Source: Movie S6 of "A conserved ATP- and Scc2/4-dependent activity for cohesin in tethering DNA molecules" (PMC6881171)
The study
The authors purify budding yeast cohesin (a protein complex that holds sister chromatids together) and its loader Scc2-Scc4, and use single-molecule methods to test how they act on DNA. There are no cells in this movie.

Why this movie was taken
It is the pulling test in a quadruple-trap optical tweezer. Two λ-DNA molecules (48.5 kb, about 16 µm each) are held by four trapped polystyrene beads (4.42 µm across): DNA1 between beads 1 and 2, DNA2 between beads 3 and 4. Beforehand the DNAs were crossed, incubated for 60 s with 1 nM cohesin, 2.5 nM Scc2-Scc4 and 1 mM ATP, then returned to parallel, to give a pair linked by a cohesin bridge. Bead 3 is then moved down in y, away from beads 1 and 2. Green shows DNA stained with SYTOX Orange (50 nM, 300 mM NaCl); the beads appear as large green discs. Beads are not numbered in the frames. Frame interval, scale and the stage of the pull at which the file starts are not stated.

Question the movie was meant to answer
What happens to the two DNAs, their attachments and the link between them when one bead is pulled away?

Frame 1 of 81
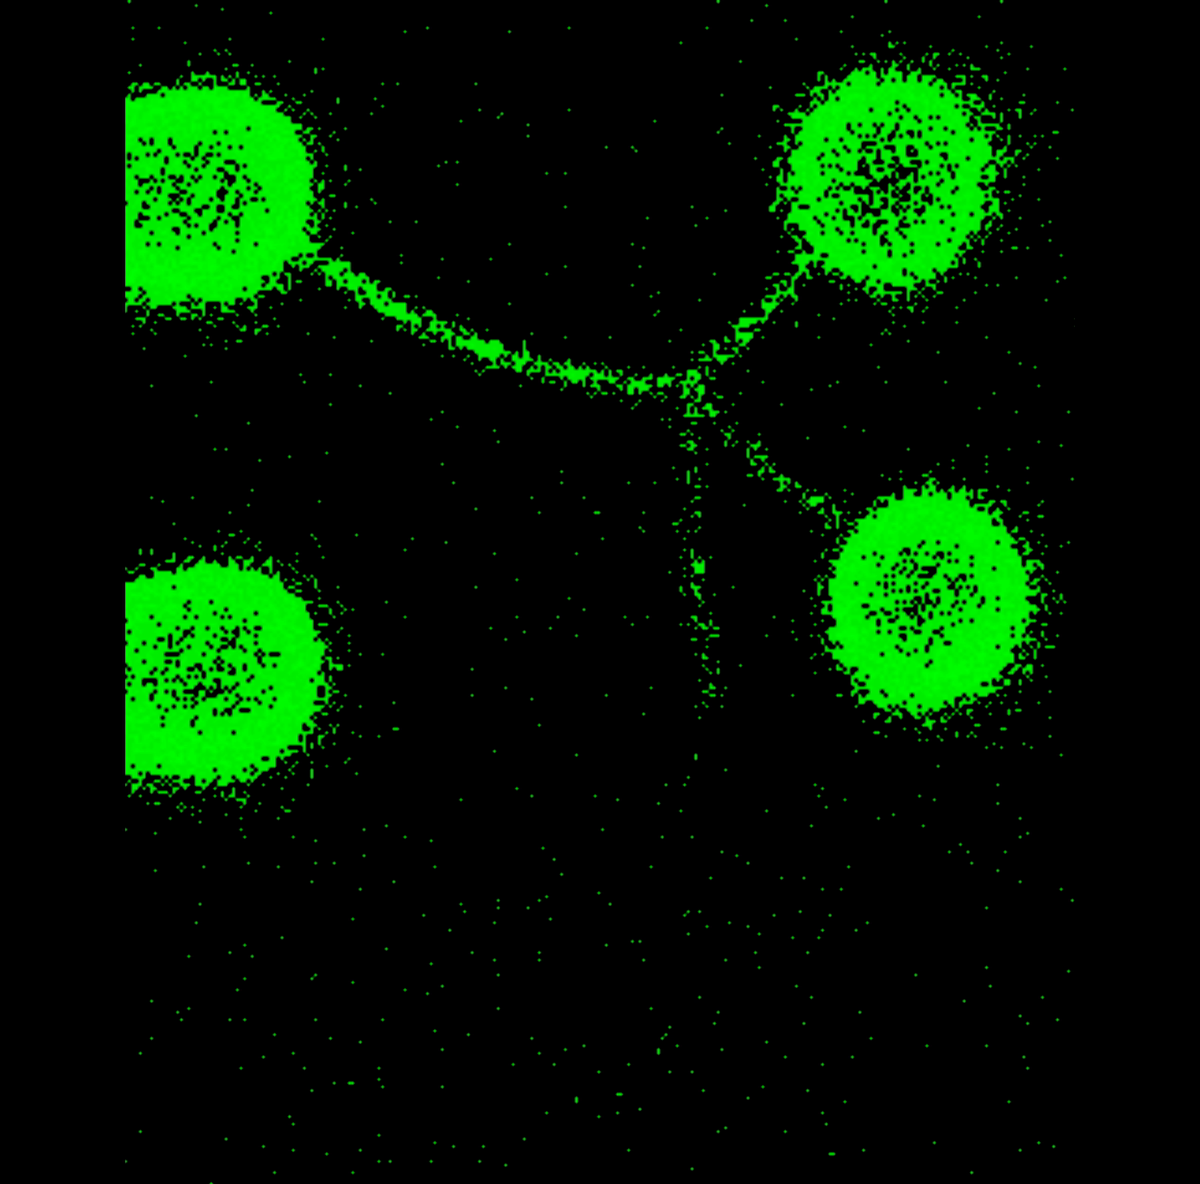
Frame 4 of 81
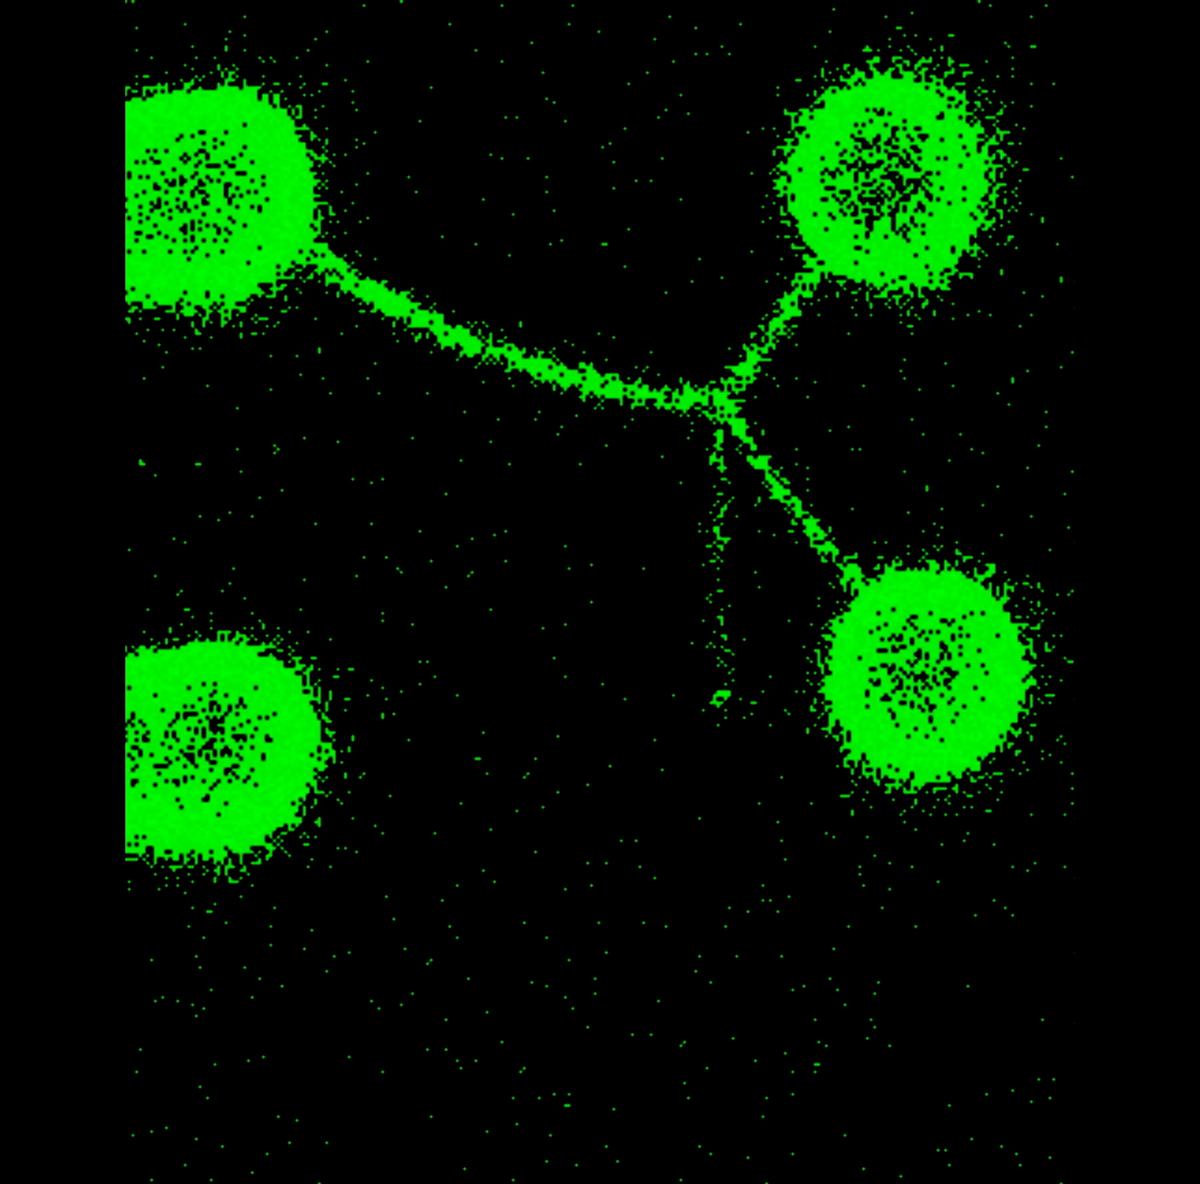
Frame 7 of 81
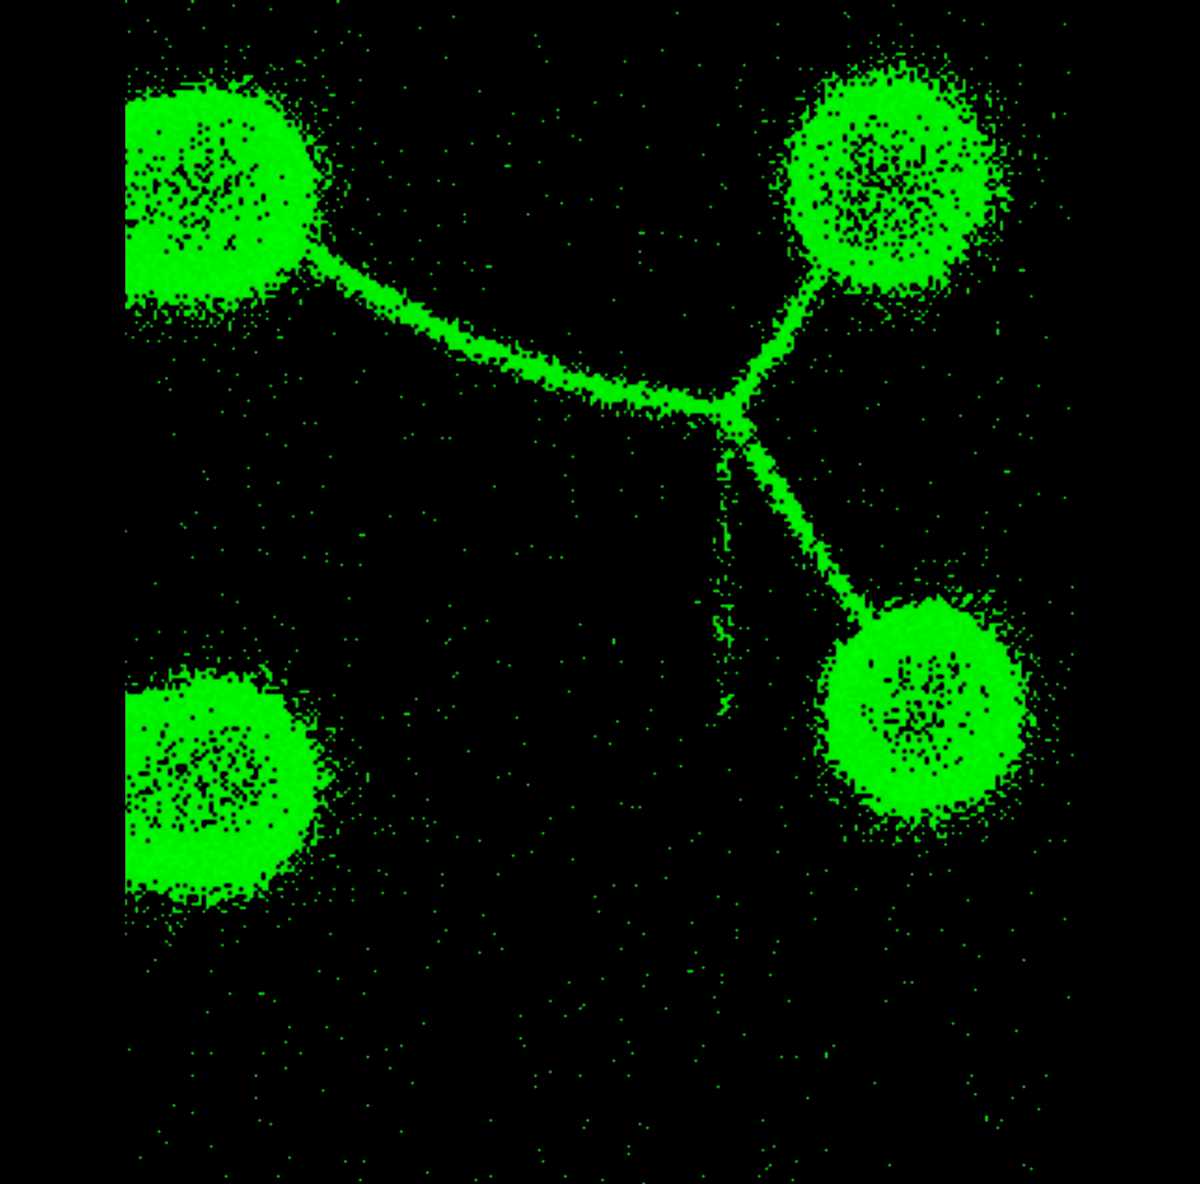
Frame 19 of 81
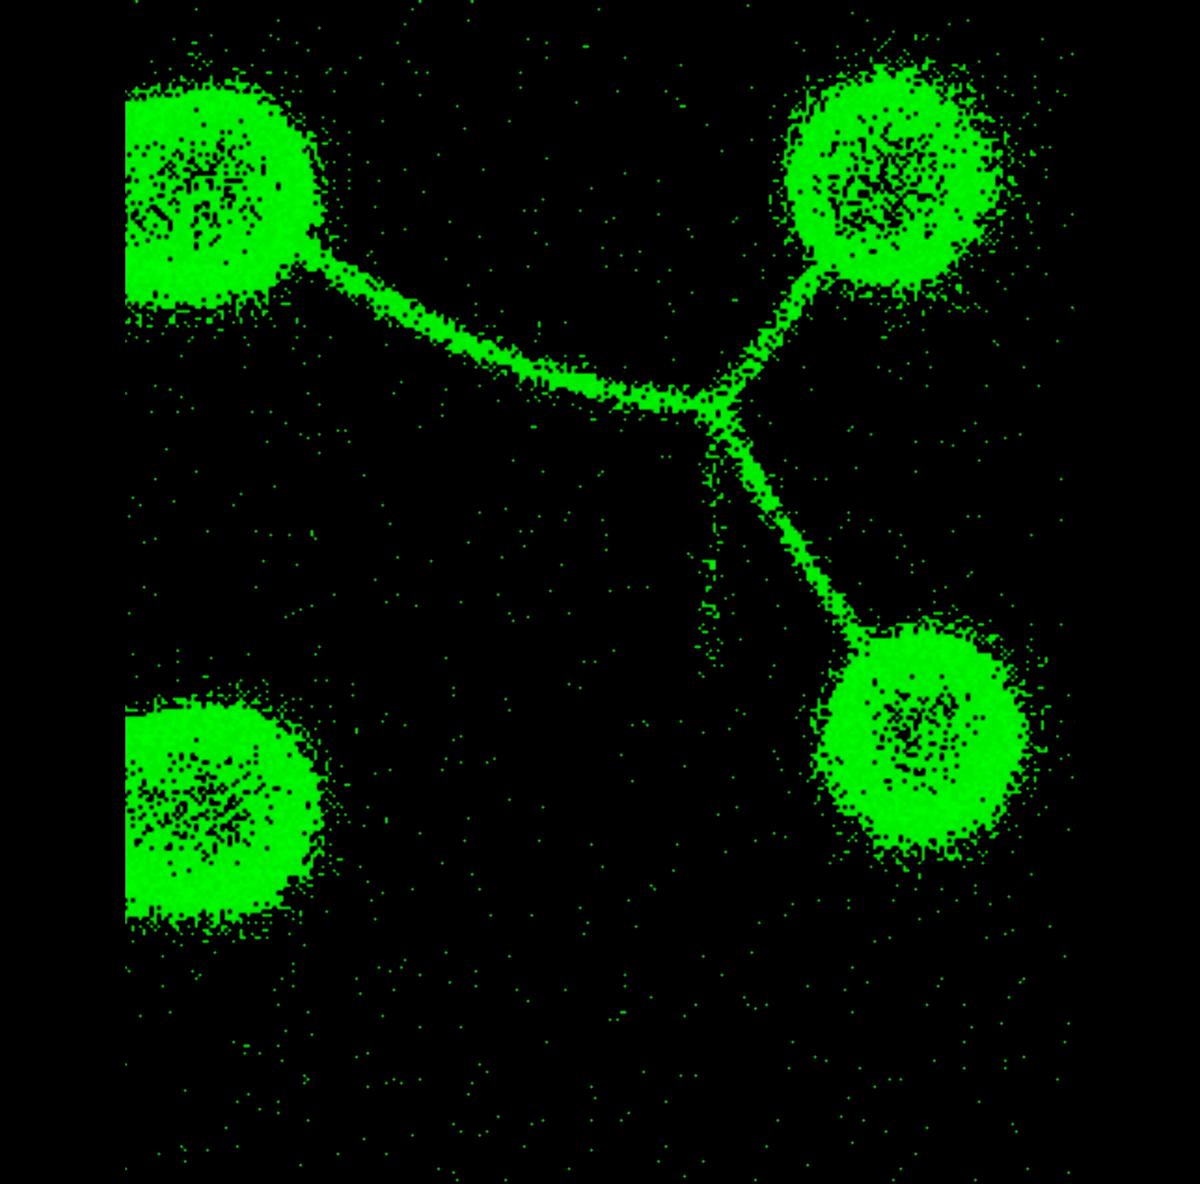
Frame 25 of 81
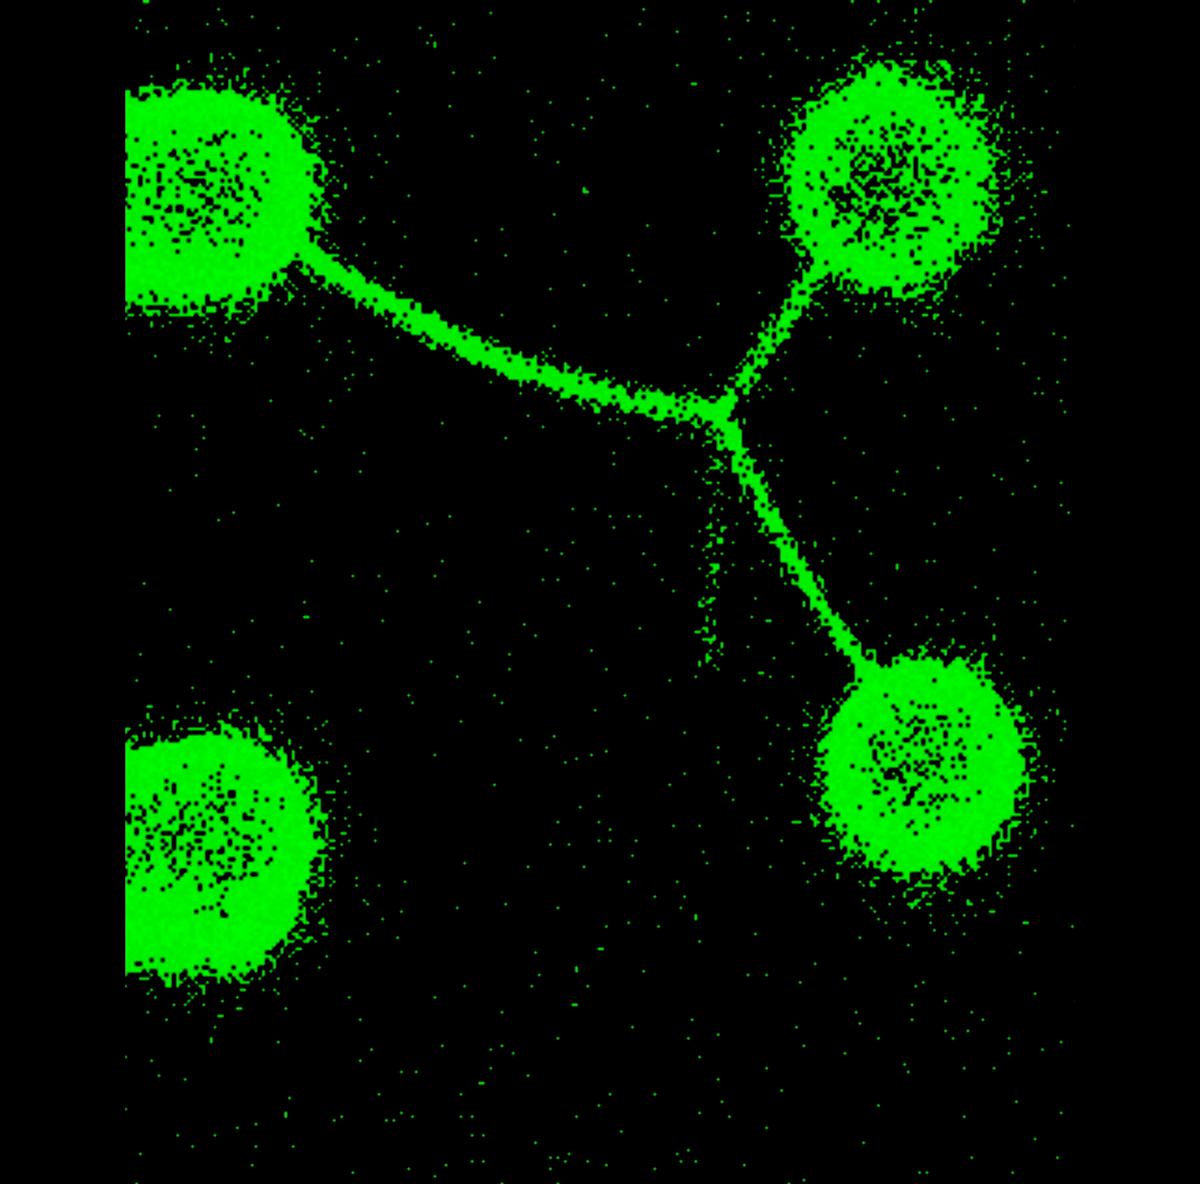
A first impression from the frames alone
DNA2 slips through the link early, then stops near one position with about 5 µm of free arm left. Seen, using bead diameter as scale: the free arm spans about 6.3 µm in frame 1, about 5.7 µm near frame 12 and about 5 µm by frames 19-23. It then stays within about 0.3 µm of that to frame 79. Meanwhile the attached arm is loaded (frames 29-32), relaxed (34, 61-67) and reloaded (73-79), recovering its span with no lasting loss from the free arm. The slip looks like a run followed by an arrest. Inference: the link may have met a stop on DNA2, such as a second cohesin, a tightened wrap or a knot, or the complex may have changed how it holds DNA2. Alternatives: the early shortening was a drop in flow, or free-arm drag now balances the pull. The bow of DNA1's left arm does not obviously shrink from frame 1 to 19, which argues weakly against a drop in flow.

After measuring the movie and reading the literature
Cohesin link slides, then stays put on one DNA
In one DNA pair (1 of 1 filmed after a DNA end came loose), about a tenth of the loose DNA slipped through the cohesin link and then stopped, while the same link still slid back and forth along the other DNA; why it stopped is unknown.

Two DNAs are joined by a cohesin link. DNA2 has lost one bead, leaving a free arm streaming in the flow and an arm held by the lower bead that remains attached. This is one pair, and no other movie shows a pulled pair with a free end, so the stop described here has a count of 1. What causes it was not tested, and no force trace for this movie was found.

What is seen. Over 8 distinct images (frames 1-22) the free arm shortens from about 316-324 to 255 px. The held arm gains the same amount, and their sum is flat. A fall in flow would not lengthen the held arm. Tightening does not explain it either: at matched stain brightness the held arm starts about 52-63 px short, even after controlling for DNA1. Without that control, DNA1 itself drifts by up to 20 px in the same sense, so the size is less certain than the direction. About 9% of DNA2 passed through the link (inference).

From frame 22 the free arm stays at 257 +/- 7 px in 16 images, and three of four refitted images agree; frame 64 reads longer and is unresolved. In 7 of the 19 images after the run the held arm is brighter than at any time in the run, yet no more DNA passes. The other 12 do not test the stop. The margin is modest, and the display is nearly binary. Creep below about 0.25 um is not excluded. Meanwhile the link moves about 300 px along DNA1 and back, driven by a smaller inferred push.

In both other movies opened, S4 and S5, the DNA2 arms also trade length, closely in S4 and less exactly in S5. Slip along DNA2 is therefore ordinary here, 3 of 3 movies counting this one. The stop is the unusual part.

What is untested. A second cohesin or cluster on DNA2 is my leading guess: cohesins did not pass each other on DNA (PMC5167347), and Fig. S7 shows sliding DNA catching on bound protein and releasing within a few pN. A tightened tangle, damaged DNA or a changed grip remain open.

The source reports sliding along DNA1 and a bridge that survives the snap (Fig. 4). I found neither DNA2 slip nor stop in the passages and figures read. Repeating the pull with labelled cohesin and recorded force would decide.

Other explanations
1. Flow drop (0.04). For: only flow stretches the free arm. Against: the attached arm gains as much as the free arm loses. DNA1's bow, 0.07-0.08 of chord in frames 4-25, is about constant, though bow also depends on tension.
2. Weak pull balanced by free-arm drag after frame 22 (0.18). For: 12 of 19 later images are no brighter than the run, and frames 34-40 and 64-67 are dim. Against: 7 of 19 are brighter with no passage, and a shorter free arm has less drag. No force data, so not excluded.
3. Tightening without slip (0.03). Against: at density 10-12 the attached arm is 225 px in frame 4 but 281-287 px in frames 34 and 40; the deficit survives a DNA1 control.
4. Bead flow shadow (0.03). For: the free arm bends around the attached bead. Against: span stays on the plateau as the bead crosses the field, except in frame 64, which is unresolved.
5. Sequence stop in mid-lambda (0.1, overlaps the causes). For: stop near 48%; the paper notes bridges near the midpoint. Against: links cross mid-DNA2 in S4 and S5 without a visible stop; these may be other molecules.
6. Display or tracking artefact (0.03). Against: two arms measured separately give the same amount; a right-side-only calibration gives the same deficits.

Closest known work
Nearest: PMC6881171, the source (opened, passages and Figs. 4, S5, S7, S8). Same: this movie; bridges slide between DNAs and resist pulling; Fig. S7 shows sliding DNA catching on bound protein; Fig. S5 shows bridges within one DNA that persist when stretched. Left as new: 1 pair in which a bridge between two DNAs slips along DNA2, stops there, and stays mobile on DNA1.
PMC11377297 (opened, passages): single cohesin slides along DNA with little resistance; single-cohesin links between two DNAs break near 20 pN. Differs: no stop of a two-DNA link in the passages read.
PMC5167347 (opened, passages): cohesin diffusing on one DNA passes obstacles of about 11 nm, not 21 nm or more, and cohesins do not pass each other. Differs: one DNA, no pulling.
PMC12326010 (opened, passages): similar quadruple-trap cohesin bridge. Differs: no slip or stop in the passages read.
PMC7875533 (abstract only): yeast cohesin clusters on DNA. PMC3670887 (abstract only): a DNA loop dragged along DNA detects bound proteins.

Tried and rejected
First tracking of frames 37, 40, 61, 64 jumped to the attached arm. Refit with restricted angles: three return to the plateau, frame 64 does not (291-297 px) and is left unresolved. On four frames where tracking had worked, the refit gave 260-266, 248, 262 and 249-250 against 260, 248, 242 and 250, so it can differ by 20 px.
Frame 61 arm lengths dropped (junction misplaced) and the junction hand-corrected for checks.
Free-arm brightness as a measure of DNA content rejected: 105-124 early, 84-104 in frames 22-34, but 114-170 in frames 43-58 with no change in span.
Forces not estimated: no force trace found for S6. Whether S5 and S6 show the same molecules is unsettled.
S5 DNA2 arm sum varies 574-615 px, so its trade is less exact than in S4 (466-488).
Nine searches found no slip-then-stop of a two-DNA link; the search reaches openly licensed titles and abstracts only.

